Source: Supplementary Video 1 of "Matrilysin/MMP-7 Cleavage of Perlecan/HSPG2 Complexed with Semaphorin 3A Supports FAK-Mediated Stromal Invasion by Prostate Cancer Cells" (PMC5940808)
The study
The authors coat culture surfaces with perlecan, a large extracellular matrix proteoglycan, or with pieces of it, seed human prostate cancer cells on top, and test how the cells respond, which cell-surface partners and signals are involved, and what the protease MMP-7 does in it.

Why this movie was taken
It is live imaging of C4-2 human prostate cancer cells seeded into a well where a circular spot of Domain IV-3 (the last seven immunoglobulin repeats of perlecan domain IV) had been dried onto the plastic. The rest of the well is uncoated, so coated and uncoated surface can be compared in one field. The view is greyscale transmitted light with no fluorescent marker; the cells are the small rounded objects. The large black areas are taken to be reference marks used to locate the spot, as in the paper's related still images. The spot's edge is not labelled. There are 9 frames; no clock or scale bar is visible in the frames seen, and the frame interval is not given.

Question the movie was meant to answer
How do the cells behave over time on the coated area compared with the uncoated surface around it?

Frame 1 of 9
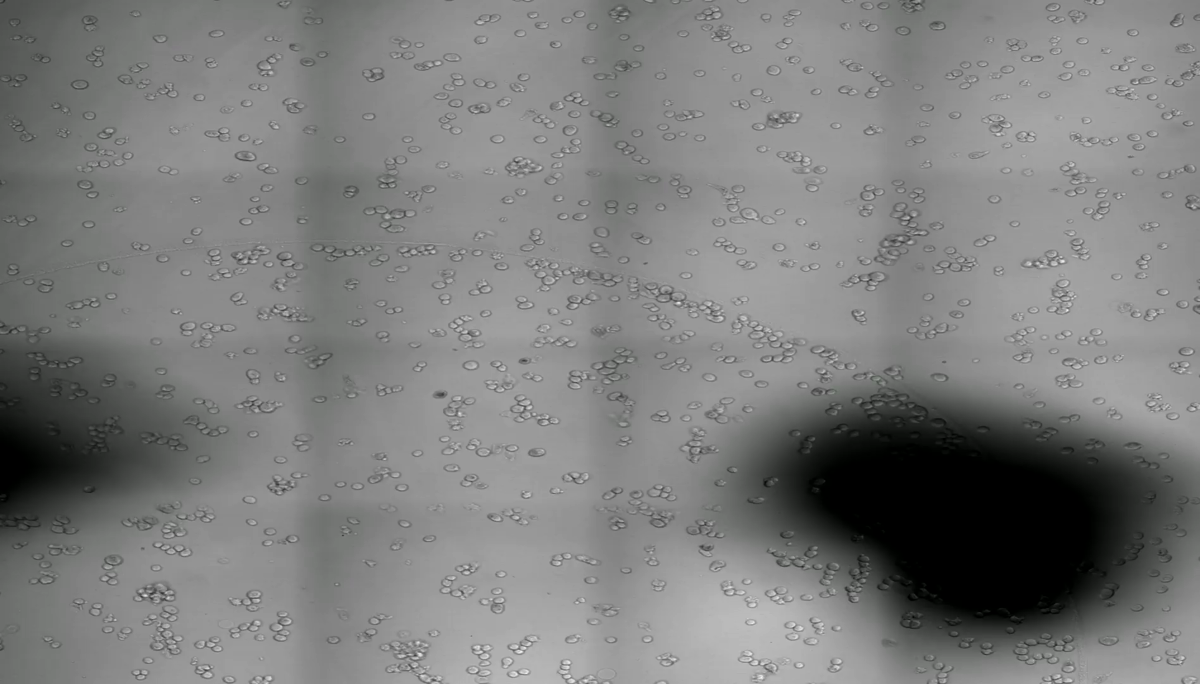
C4-2 cells are an androgen-insensitive, LNCaP-derived prostate cancer line (PMC8004947) that grows attached to a surface. Trypsinised cells round up; after settling, they normally engage the substrate through receptors such as integrins, build actin-based protrusions and flatten, while cadherins bind neighbours together. The balance between these two kinds of adhesion helps decide whether cells spread and disperse or gather into clusters. In tissue, perlecan lies in basement membranes and stroma that invading cells must cross, and MMP-7 can cut it. This well asks how Domain IV-3 alone shifts that balance, with uncoated plastic as the internal control.

The cells are probably in the early, just-settled state: most are rounded but many have lobed, bleb-like margins, as singles, pairs, short chains and small groups, and few are elongated. Blebbing would fit a cortex still recovering from detachment, though debris stuck to cells could look similar. Cells also line the inner side of a faint arc that rises, curves down, runs beneath the large reference mark and reappears beyond it. This is probably the rim of the dried spot, with the coated area on its concave side, though the edge is unlabelled. Within two to three cell diameters inside the arc, cells cover about 38% of the surface, against 8% just outside. Rim protein, settling against a ridge or early sliding off the coating could concentrate them there. Away from the arc, density (roughly 11–16% covered) and shape look broadly similar on both sides, so the rim row is the only clear difference so far.

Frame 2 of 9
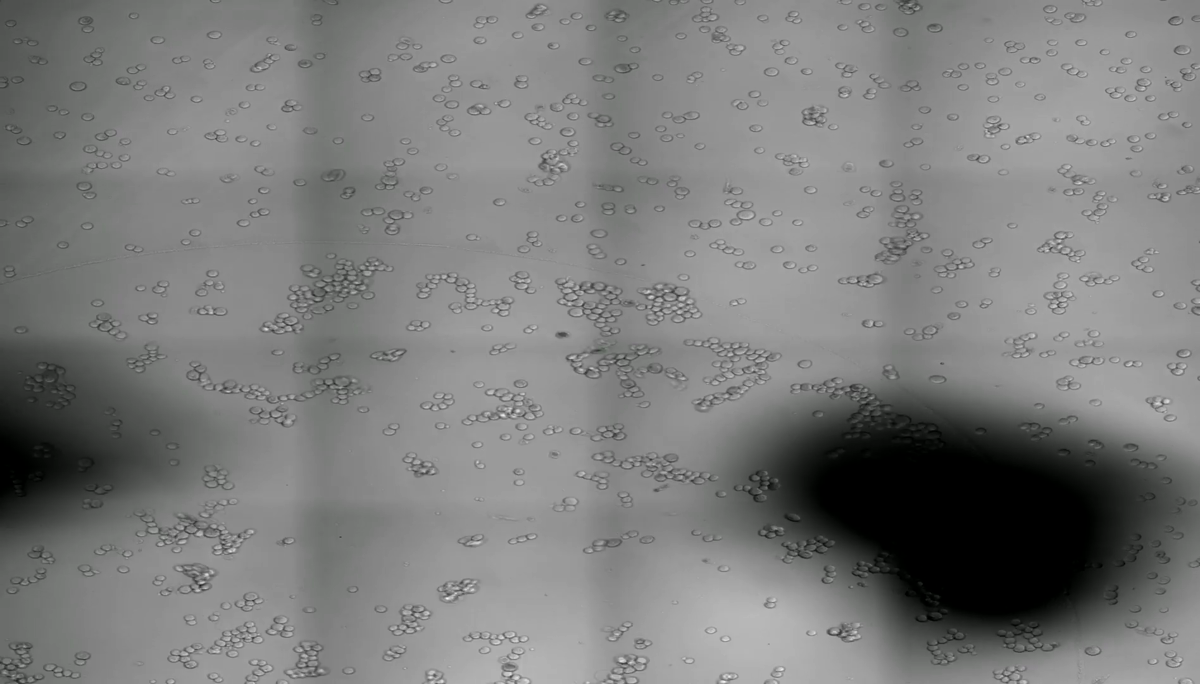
C4-2 cells inside the arc are now gathering with one another, while those outside mostly hold their places. Inside, the scattered singles and pairs have joined into long chains, branched strings and compact sheets with cell-free surface between them. Separate cells and groups there fall from about 210 to 115, with little change in covered area, so cells are gathered rather than lost. Most of the row along the arc has drawn back into sheets a few cell diameters further in, so those cells were not firmly held at the rim. Outside, many of the same singles and small groups sit almost where they were. This strengthens the reading that the arc bounds Domain IV-3.

On both surfaces the lobed, bleb-like margins have largely gone and cells are now smooth and round. The cortex has probably recovered everywhere, so that recovery does not depend on the coating, whereas gathering does.

Cells on the coating probably grip the substrate weakly, so they can be carried or roll until they meet, and then stick together, perhaps through cadherins. They show no obvious spreading protrusions, which favours passive drift over crawling, though the sparse sampling cannot exclude active movement. Weak anchorage alone could produce this clustering; whether Domain IV-3 also signals cells to strengthen cell–cell adhesion cannot be judged here.

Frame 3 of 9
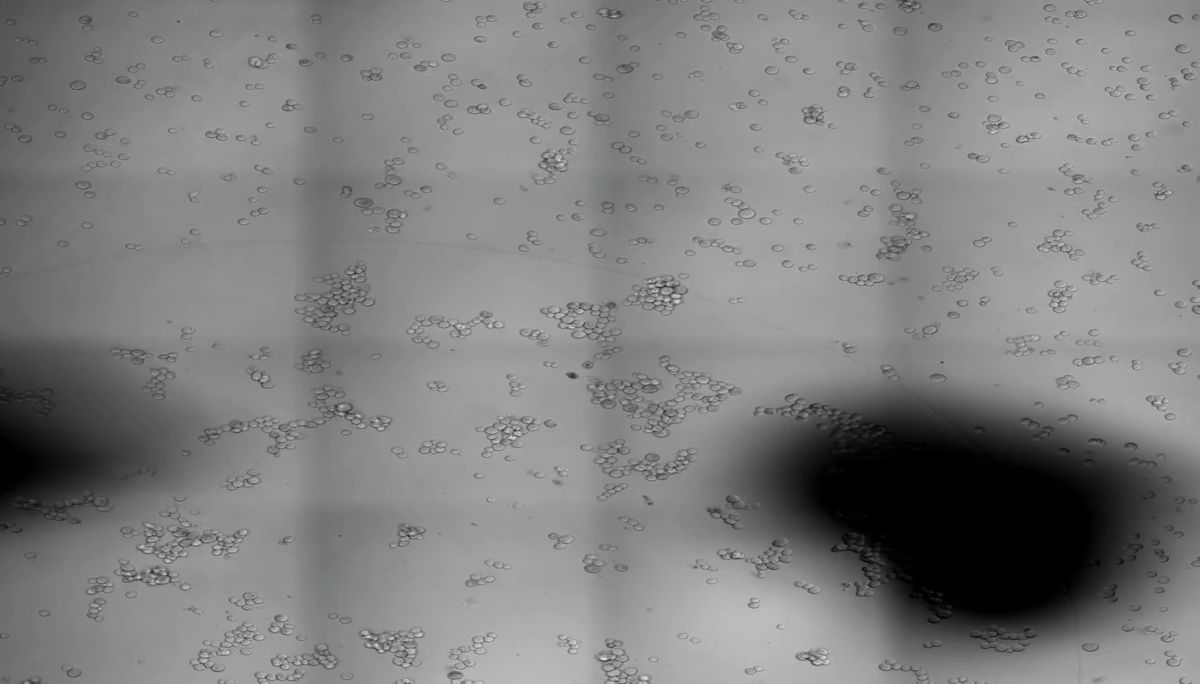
On Domain IV-3, the C4-2 cells now move as joined groups rather than as loose singles, so their hold on each other outlasts their hold on the coating. A curved chain shifts and bends without breaking, and a sheet with a gap in its middle moves with the gap intact. Two branched strings have met and merged into one larger network, while another group has folded into a U and the aggregate nearest the left mark has drawn in. Groups that travel whole probably have real cell–cell adhesion, though which molecules provide it is not visible.

Neighbouring groups move in different directions: one compact aggregate shifts outward until it straddles the arc, while the sheet beside it moves further in. One uniform current does not explain this; local eddies, or cells tugging on one another, could. Outside the arc, singles and small clusters keep nearly the same positions for a second interval. They are still mostly round, so they seem to be anchored to the plastic without having spread, which supports weak anchorage as the coating's main effect.

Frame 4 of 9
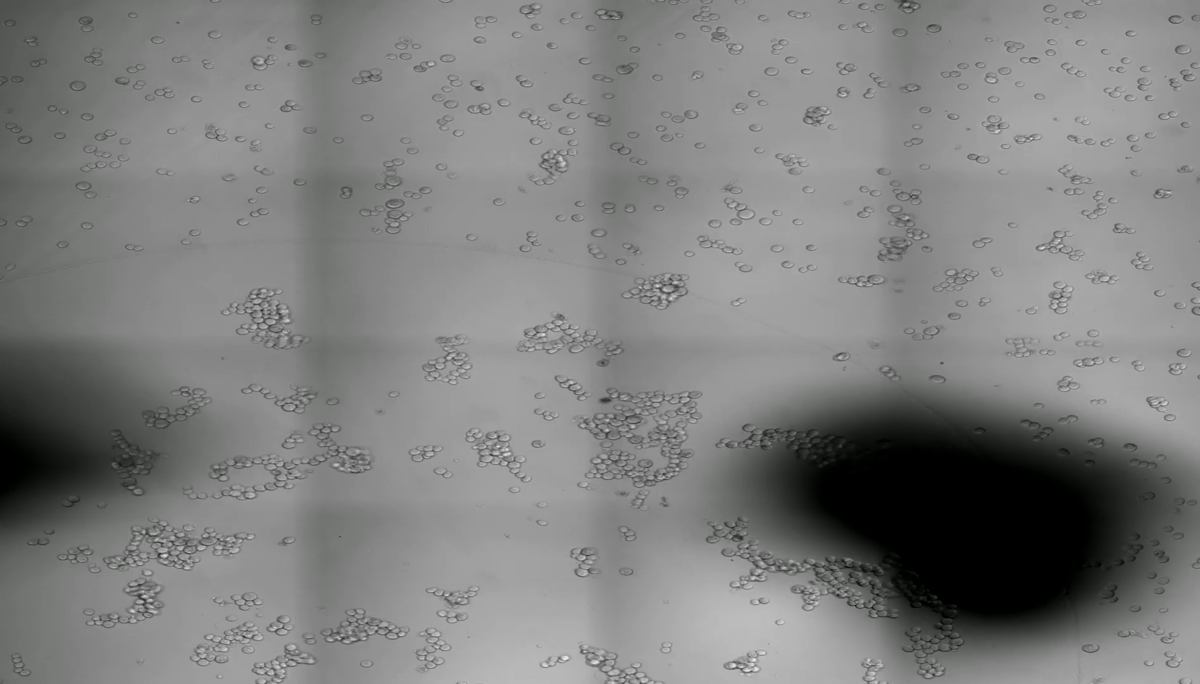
C4-2 cells on Domain IV-3 are now building larger aggregates from smaller ones, leaving few singles and wider cell-free areas. The two networks in the middle of the spot have joined into one sheet around a gap, and scattered groups have gathered into a broad sheet beside the large mark. Chains also curl: one has closed into a ring with a short tail, and another now forms part of a loop whose end is a dense knot of overlapping cells. Cells probably add contacts wherever flexible strands meet, while overlap in the knot suggests that cell–cell adhesion is beginning to win over contact with the coating. Drift could bring strands together; contractile pulling might help, but is not shown.

The compact aggregate at the arc stays put while the sheet further inside shifts and turns. It may be held by cells touching uncoated plastic. Beyond the arc, most singles and small clusters again keep their places, still largely rounded, so the contrast is persisting.

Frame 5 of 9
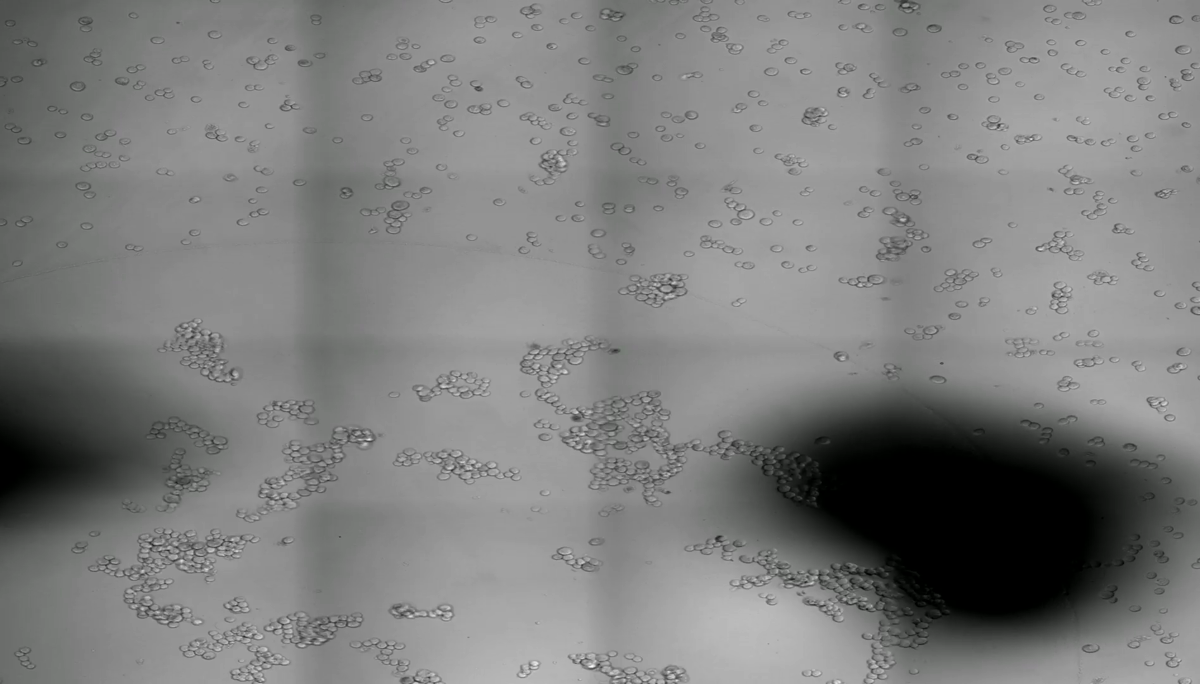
C4-2 aggregates on Domain IV-3 are now linking into larger networks and drawing in. The central sheet has largely closed its gap and gained strands to the group nearer the arc and to a group lying on the arc-side flank of the large mark, so three bodies are now connected. The broad sheet that formed beside that mark in the last interval remains separate. The loop ending in a dense knot has narrowed, and the thin string between loop and knot has shortened and thickened. Cells probably gain neighbours as strands fold together. Cortical tension could drive this, but drift bringing flexible strands into contact would look similar.

The small ring turned by about a quarter-turn with its tail attached, and the sheet nearest the left mark moved further as a unit. Such whole-body rotation fits cohesive groups barely anchored to the coating, and does not require crawling.

The aggregate at the arc and most of the rounded cells beyond it again stay put, so the uncoated surface still holds cells that remain largely unspread and dispersed.

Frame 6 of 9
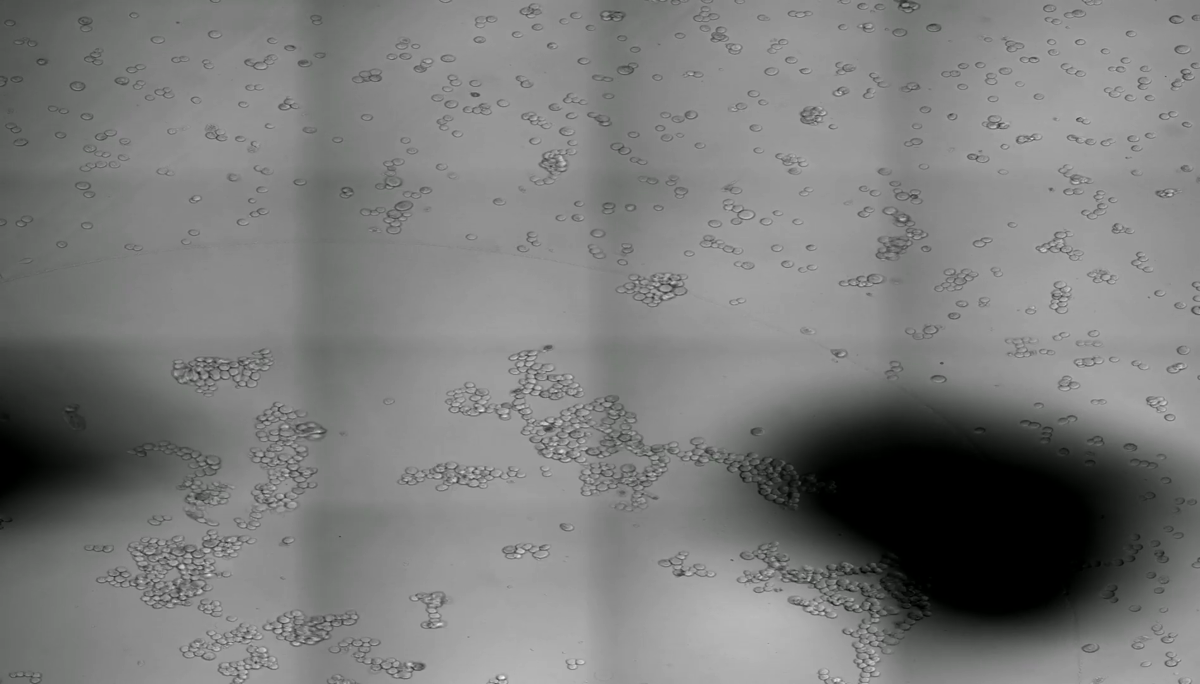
C4-2 groups on Domain IV-3 are still merging, and they behave as flexible, cohesive bodies. The ring has turned roughly half a turn and joined the central network by its tail, while the U-shaped group has met the loop-and-knot aggregate. A dumbbell-shaped chain and the sheet nearest the left mark each swung round without breaking up, and a branched group below that mark has folded into a more compact sheet. Contacts made when groups collide therefore last, probably because cell–cell adhesion far exceeds grip on the coating.

Merging is not simply steady contraction: the central sheet shifted toward the left mark and looks more open in places, yet stayed linked to the group on the large mark's arc-side flank. Mobility is also uneven. One elongated cluster barely moved, and a lone cell beside the branched group, with a scrap of debris next to it, has kept its place since the first frame. The coating therefore probably weakens attachment without abolishing it everywhere.

Outside the arc, rounded singles and small clusters again hold their places, as does the aggregate at the arc.

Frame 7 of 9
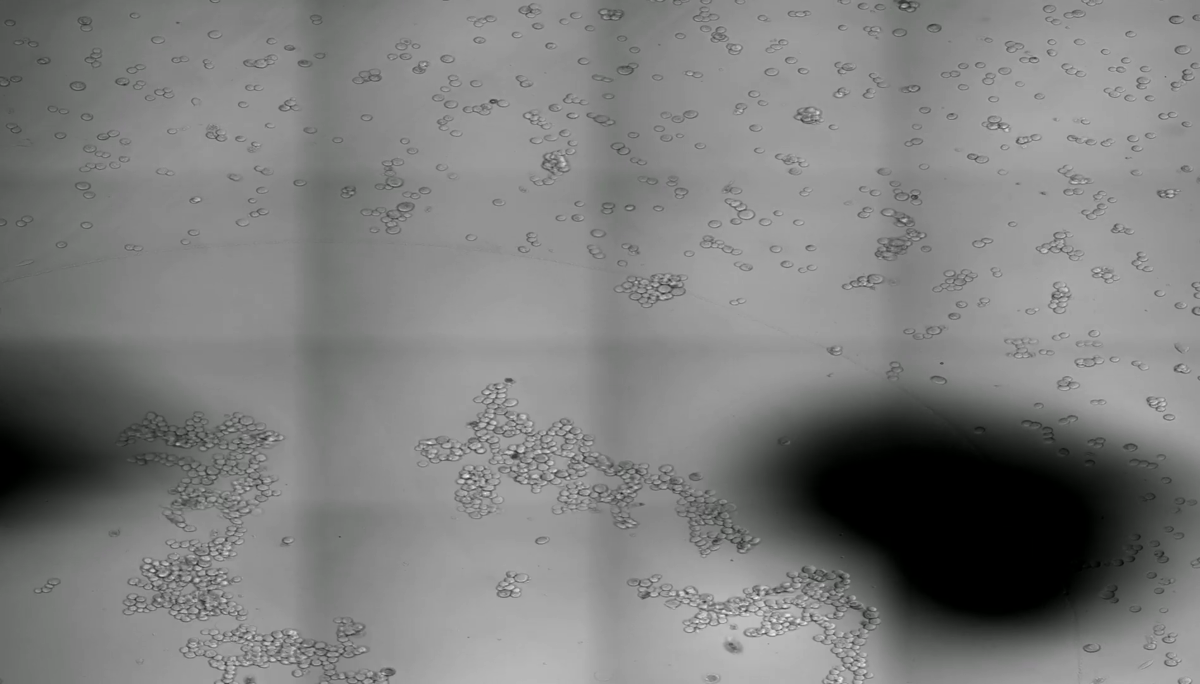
C4-2 cells on Domain IV-3 are now consolidating into a few large bodies, and cohesion both links groups and reshapes them. Near the left mark, separate sheets and strings have met to form an almost continuous column, leaving a wider bare zone inside the arc. The central network shifted and bent, and the group on the large mark's arc-side flank swung away from the mark while remaining attached. The separate broad sheet beside that mark also drew back from it, and a small neighbouring group joined its tip. The cell–cell links thus survive considerable displacement.

Two small groups also compacted: a short chain of about seven cells folded into a clump, and the elongated cluster appears to have rounded up beside the central network. If so, its earlier stillness was temporary, not lasting anchorage. Cells that gain neighbours in this way probably maximise cell–cell contact, perhaps helped by cortical tension, although passive folding would look alike.

The lone cell beside the left column still stays put, so grip varies. Beyond the arc, rounded singles and small clusters hold their places again, as does the aggregate on it.

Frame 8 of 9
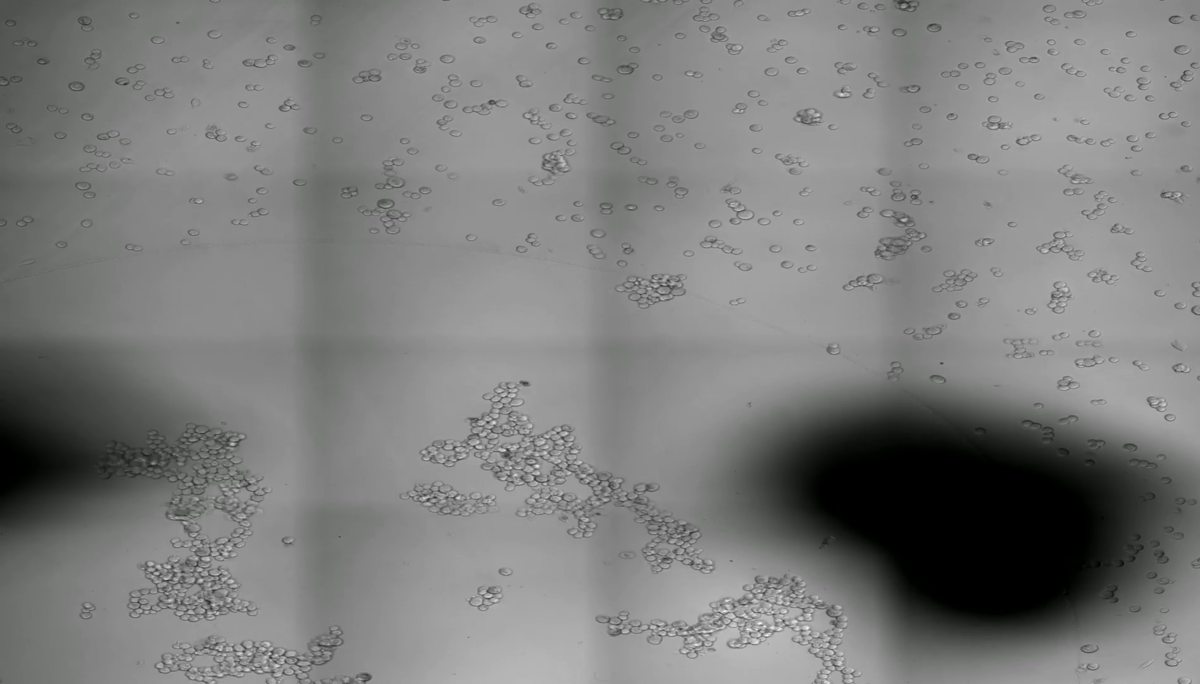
C4-2 aggregates on Domain IV-3 keep moving and rearranging, but this interval brings more reshaping than merging. The cluster that lay beside the central network has swung round, drawn away and lengthened. Its rounding in the last frame was therefore not lasting compaction, which weakens that example of cells maximising their contacts. It probably had not formed durable contacts with the network; proximity alone does not join groups.

Cohesion elsewhere survives the motion. The central network's long arm bends inward without breaking, a nearby loose cell appears to have joined it, and the broad sheet that drew back from the large mark shifts inward as a connected body. Near the left mark, two strands have closed into a crowded sheet, where overlapping cells probably gain neighbours, while an open window persists below. A small clump and its neighbouring single cell drift the same way, favouring fluid motion over independent crawling, though one lone cell near the left column stays fixed.

Beyond the arc, most cells remain rounded, dispersed and in place, but a few singles are now drawing out into thin, pointed shapes, probably the start of spreading. That is direct evidence that plastic gives at least some cells usable grip; no comparable cell is obvious on the coating.

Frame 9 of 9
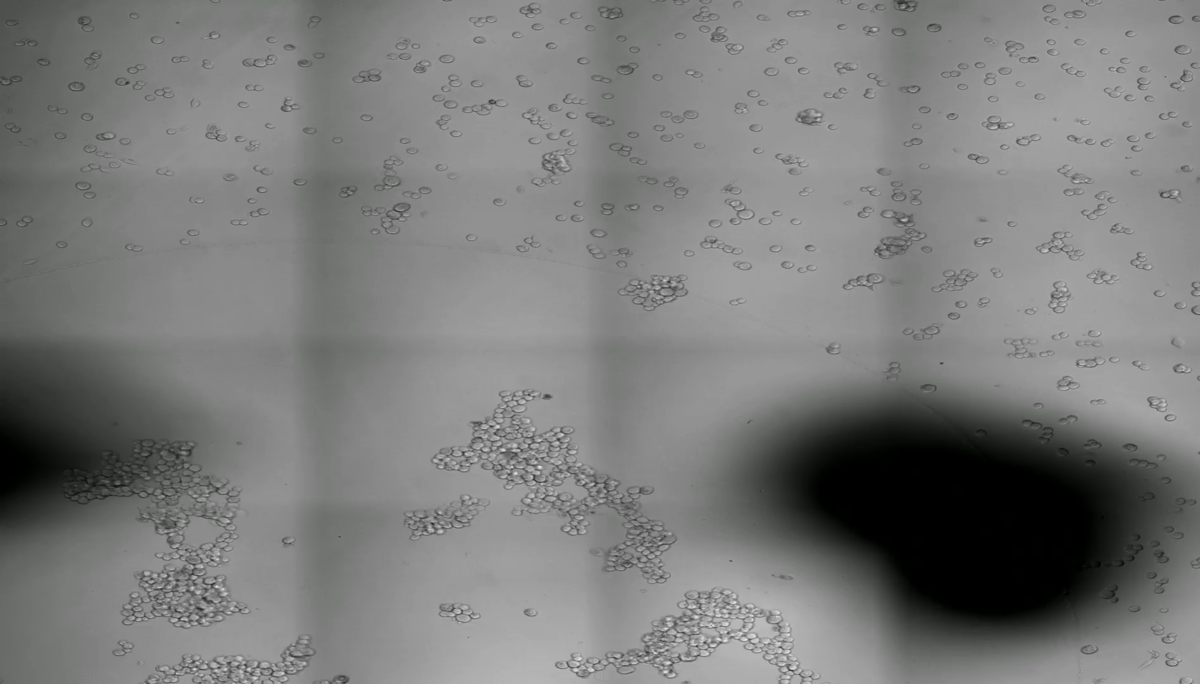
C4-2 aggregates on Domain IV-3 end the movie cohesive but still mobile: this interval bends and carries them without an obvious major merger. The central network's long arm folds further inward as its far tip bends the other way, yet its links hold. The broad sheet near the large mark shifts inward as a body by several cell diameters and looks more crowded, and the left column moves toward its mark. The separate cluster beside the network swings round again without joining, so nearness alone still does not produce adhesion.

The small clump and its neighbouring single cell, which I described as drifting together, now move apart; that weakens the case for shared flow, leaving local eddies, rolling or active movement possible. The lone cell near the left column remains fixed.

Beyond the arc, most cells stay rounded, dispersed and in place, while a few more are thin and spindle-shaped, so spreading is probably beginning there. Overall, Domain IV-3 probably lowers substrate grip enough for lasting cell–cell contacts to dominate. Whether it also signals stronger cell–cell adhesion, and through which receptors, this unlabelled movie cannot show.

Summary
C4-2 cells balance grip on the substrate against grip on each other, and Domain IV-3 appears to shift that balance towards each other. No clock or frame interval is given, so times are frame numbers. In frame 1, rounded, often bleb-edged and probably just-settled cells lie as singles and small groups on both sides of a faint arc, the likely rim of the dried spot, with a row along its inner side. By frame 2, cells on both sides are smooth, but those inside have drawn back from the rim and joined into chains and sheets. In frames 3–5 these groups travel, turn and merge while staying linked, leaving few singles and a widening bare zone. By frame 7 a few large networks hold most of the cells, and in frames 8–9 these bend and shift without an obvious major merger. Separate cells and groups inside fall from about 210 to 12 while covered area stays near 14–17%, so cells gather rather than disappear; outside there are still about 230. Outside the arc, most cells stay rounded, dispersed and in place from about frame 2, with a few turning spindle-shaped in frames 8–9. Weak anchorage plus lasting contacts, perhaps cadherin-based, probably explains this; neither molecule nor force is visible.

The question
On the presumed coating, C4-2 cells detach or fail to hold, gather, and move as cohesive aggregates; on uncoated surface they mostly stay dispersed and fixed, and only a few begin to spread. The movie shows this contrast clearly: frame 1 differs mainly in the rim row, frame 2 brings the first clear divergence, frame 3 established clusters, and frames 5–9 large mobile networks beside a stable field. It only partly ties the contrast to Domain IV-3, because the edge is inferred and no spot of another protein is shown. It cannot separate reduced substrate grip from strengthened cell–cell adhesion, nor identify receptors, signals or MMP-7's role. In other work, Domain IV-3 interacts with semaphorin 3A in a complex with plexin A1 and neuropilin-1, and E-cadherin and F-actin align at contacts in C4-2 microtumours treated with it (PMC8004947), so a signal to cell–cell adhesion is plausible.

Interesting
1. Cells empty the zone just inside the arc, and the nearby groups end further in (frames 2–9), yet one aggregate shifts outward to straddle the arc (frames 2–3) and then stays put. Coating density might vary across the spot, fluid might carry loose cells, or touching uncoated plastic might anchor a whole group. I am confident of the clearing and of the aggregate's arrest, not the cause. Test: label Domain IV-3, track beads, and compare a control-protein spot.

2. A lone cell near the left column stays fixed in all nine frames while its neighbours leave and aggregates move past. It might sit on a coating gap or a surface defect (debris lies beside it), carry different receptors, or have secreted its own matrix. Confidence in the cause is low, as it is one cell. Test: gentle wash-off, then stain survivors for integrins and matrix.

3. Aggregates remain branched and flexible, with open windows at frame 9, and a neighbouring cluster swings without joining (frames 7–9). Contacts may be durable but cortical tension too low to round them into spheroids, or the movie may be too short. I am moderately sure of the shape, unsure of the reason. Test: image longer, with myosin inhibition or calcium chelation.

